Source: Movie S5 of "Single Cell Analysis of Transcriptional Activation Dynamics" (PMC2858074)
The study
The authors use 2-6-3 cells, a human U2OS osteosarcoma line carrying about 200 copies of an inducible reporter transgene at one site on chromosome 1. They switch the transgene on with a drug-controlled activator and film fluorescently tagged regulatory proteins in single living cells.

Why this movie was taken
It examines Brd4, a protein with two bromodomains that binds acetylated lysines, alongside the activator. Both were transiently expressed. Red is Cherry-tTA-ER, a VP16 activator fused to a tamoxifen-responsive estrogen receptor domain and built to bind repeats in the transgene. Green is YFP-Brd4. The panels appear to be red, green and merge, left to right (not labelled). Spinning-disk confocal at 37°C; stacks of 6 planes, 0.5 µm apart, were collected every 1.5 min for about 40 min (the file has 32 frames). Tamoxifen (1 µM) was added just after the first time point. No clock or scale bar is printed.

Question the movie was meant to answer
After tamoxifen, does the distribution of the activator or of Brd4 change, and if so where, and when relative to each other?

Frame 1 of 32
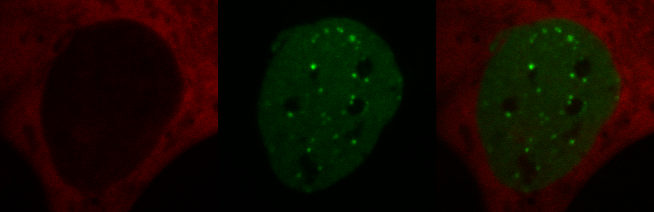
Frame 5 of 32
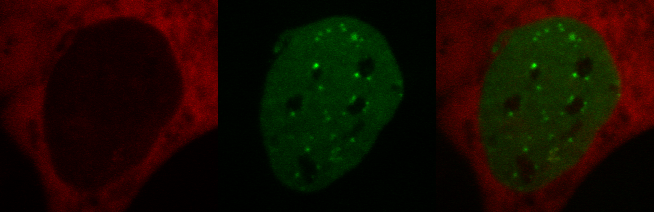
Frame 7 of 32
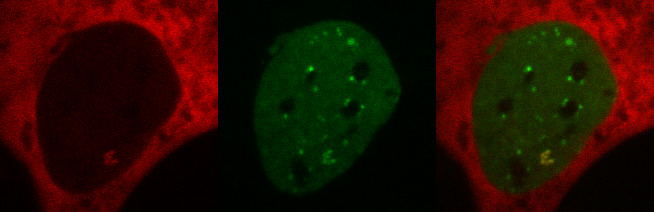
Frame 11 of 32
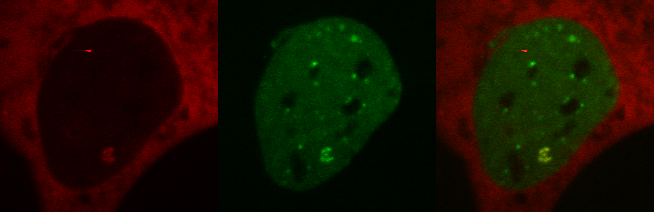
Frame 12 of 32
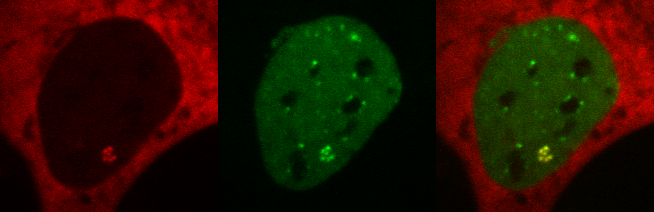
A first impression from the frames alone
Brd4 leaves its older foci across the nucleus, starting before the array is visible. Seen: the many sharp Brd4 foci of frame 1 lose contrast against the nucleoplasm within the first few frames, before array signal appears at frame 4. Most are uncountable by the end, while the array becomes the dominant Brd4 structure. Established: Brd4 exchanges on chromatin within seconds, so bleaching should dim foci and nucleoplasm together instead of erasing contrast. Inference: something changes Brd4 partitioning across the nucleus. Candidates are competition from the array, a response to tamoxifen or medium addition, light stress, squelching of coactivators by free VP16, or dissolving overexpression condensates. The early onset argues against array competition as the only cause. Axial drift remains a serious alternative because only a few micrometres were imaged.

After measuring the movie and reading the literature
Older Brd4 spots fade as new array lights up
In the single cell filmed, most small pre-existing spots of the chromatin-reading protein Brd4 lose their extra brightness over about 45 minutes while a switched-on gene array gains Brd4; neither simple bleaching nor blur explains it, but the cause is untested.

The tests that would settle the cause cannot be run here: there is one Brd4 cell, one frame before tamoxifen, and no Brd4 time-lapse without drug, activator or array. What follows is therefore a confirmed event in 1 of 1 cell with an untested mechanism.

At the start, Brd4 sits in many small foci, several beside nucleoli and along the upper nuclear edge. By the end the nucleus is almost smooth except for the activated transgene array. Because each frame is rescaled, I compared foci with the surrounding nucleoplasm. Clear foci fall from 27 to 8. Fifteen tracked foci keep 17% of their summed excess (15 of 15 down), with a time constant near 20 minutes. One cluster keeps about half. The direction holds for any plausible display gamma.

The claim that loss starts before the array needs narrowing. Array structure is faintly visible at frame 4, so only the first three frames count. By frame 3 about 10% is gone, significant in five of six selections of foci; the larger step, to 70-82%, comes at frame 4. One untracked measure shows almost no loss at frame 2.

Optical causes do poorly. Foci dim about five-fold without widening, whereas synthetic blur would have widened them; nucleoli stay equally dark. A fall of about 8% in nuclear area and a softer edge count against perfect stability, so height change may contribute.

Array competition alone is unlikely: the array ends with about 1.7% of imaged Brd4, roughly half of what foci lose. A scarce shared partner could rescue it. Nuclear activator does not rise measurably, but this test is insensitive. A Brd2 cell under the same protocol gains spot contrast, which speaks against generic stress, yet it is one cell of another protein. Pol II spots dip slightly early on in transfected and untransfected nuclei, inconclusively.

The paper's text discusses and plots Brd4 only at the array. Figure 7A shows many puncta in an inactive cell and few after three hours of tamoxifen, unremarked.

The nearest opened paper shows JQ1 dispersing Brd4 puncta in living U2OS cells within minutes; stress also releases Brd4 from chromatin. What remains new is focus loss without an inhibitor during induction. I call it a real redistribution in one cell, cause undetermined, a new case of a known kind.

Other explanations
1. Array competition or titration: sole cause about 0.12, contributor about 0.35. For: the array appears at f4, as the loss steepens. Against: about 10% lost earlier; by f6 about 280 units lost from foci against about 33 gained at the array; the array ends at 288 of about 17,000 units, 1.7% of imaged Brd4, too little to deplete a free pool. A scarcer shared partner could still be limiting.
2. VP16 squelching: about 0.12. For: activator reaches the array by f5, so some is in the nucleus. Against: nuclear/cytoplasmic red is flat (0.21-0.28), an insensitive test.
3. Axial drift or flattening: about 0.12. For: area and edge slope fall; single plane or projection is not stated. Against: constant width, same nucleoli, sharp array, smooth loss everywhere.
4. Bleaching, rescaling, gamma or offset: about 0.05. Gamma changes size, not direction. Slowly exchanging foci bleaching against fresh soluble YFP is not formally excluded.
5. Falling concentration dissolving overexpression condensates: about 0.1; untestable because frames are rescaled.
Rivals overlap, so probabilities do not sum to one.

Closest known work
Nearest opened: PMC11238092 (passages). Same: Brd4 puncta lost in living U2OS nuclei. Differs: caused by JQ1, within 2 min, reversible. Left as new: loss without an inhibitor, during activator/tamoxifen induction.
PMC7746802 (passages): UV moves Brd4 from chromatin to soluble fraction by 30 min. Same time scale; differs: UV, fractionation, no foci.
PMC12450640 (passages): HSV-1 or HMBA redistributes Brd4 from chromatin and it associates with viral DNA. Similar host-to-template shift; differs: infection, biochemistry.
PMC3836737 (abstract only): Brd4 displaced from HPV replication foci; different system.
PMC4115480 (abstract only): FRAP assay of bromodomain inhibitors.

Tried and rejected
- Defocus: spot width with a synthetic blur control; not supported.
- Large loss before the array: my first estimate (28% by f4) is withdrawn, since the array is faintly visible at f4; the safe figure is about 10% by f3.
- Selection bias: foci chosen in f1-f6; early loss survives in 5 of 6.
- Gamma: direction unchanged.
- Nuclear red as squelching clock: flat, insensitive.
- Untransfected Pol II neighbour as light control: first segmentation failed; second shows a small noisy dip, inconclusive.
- High-frequency noise as bleaching gauge: 0.096 to 0.12-0.13, uncalibrated.
- Ten literature searches found no report of this loss upon array induction.

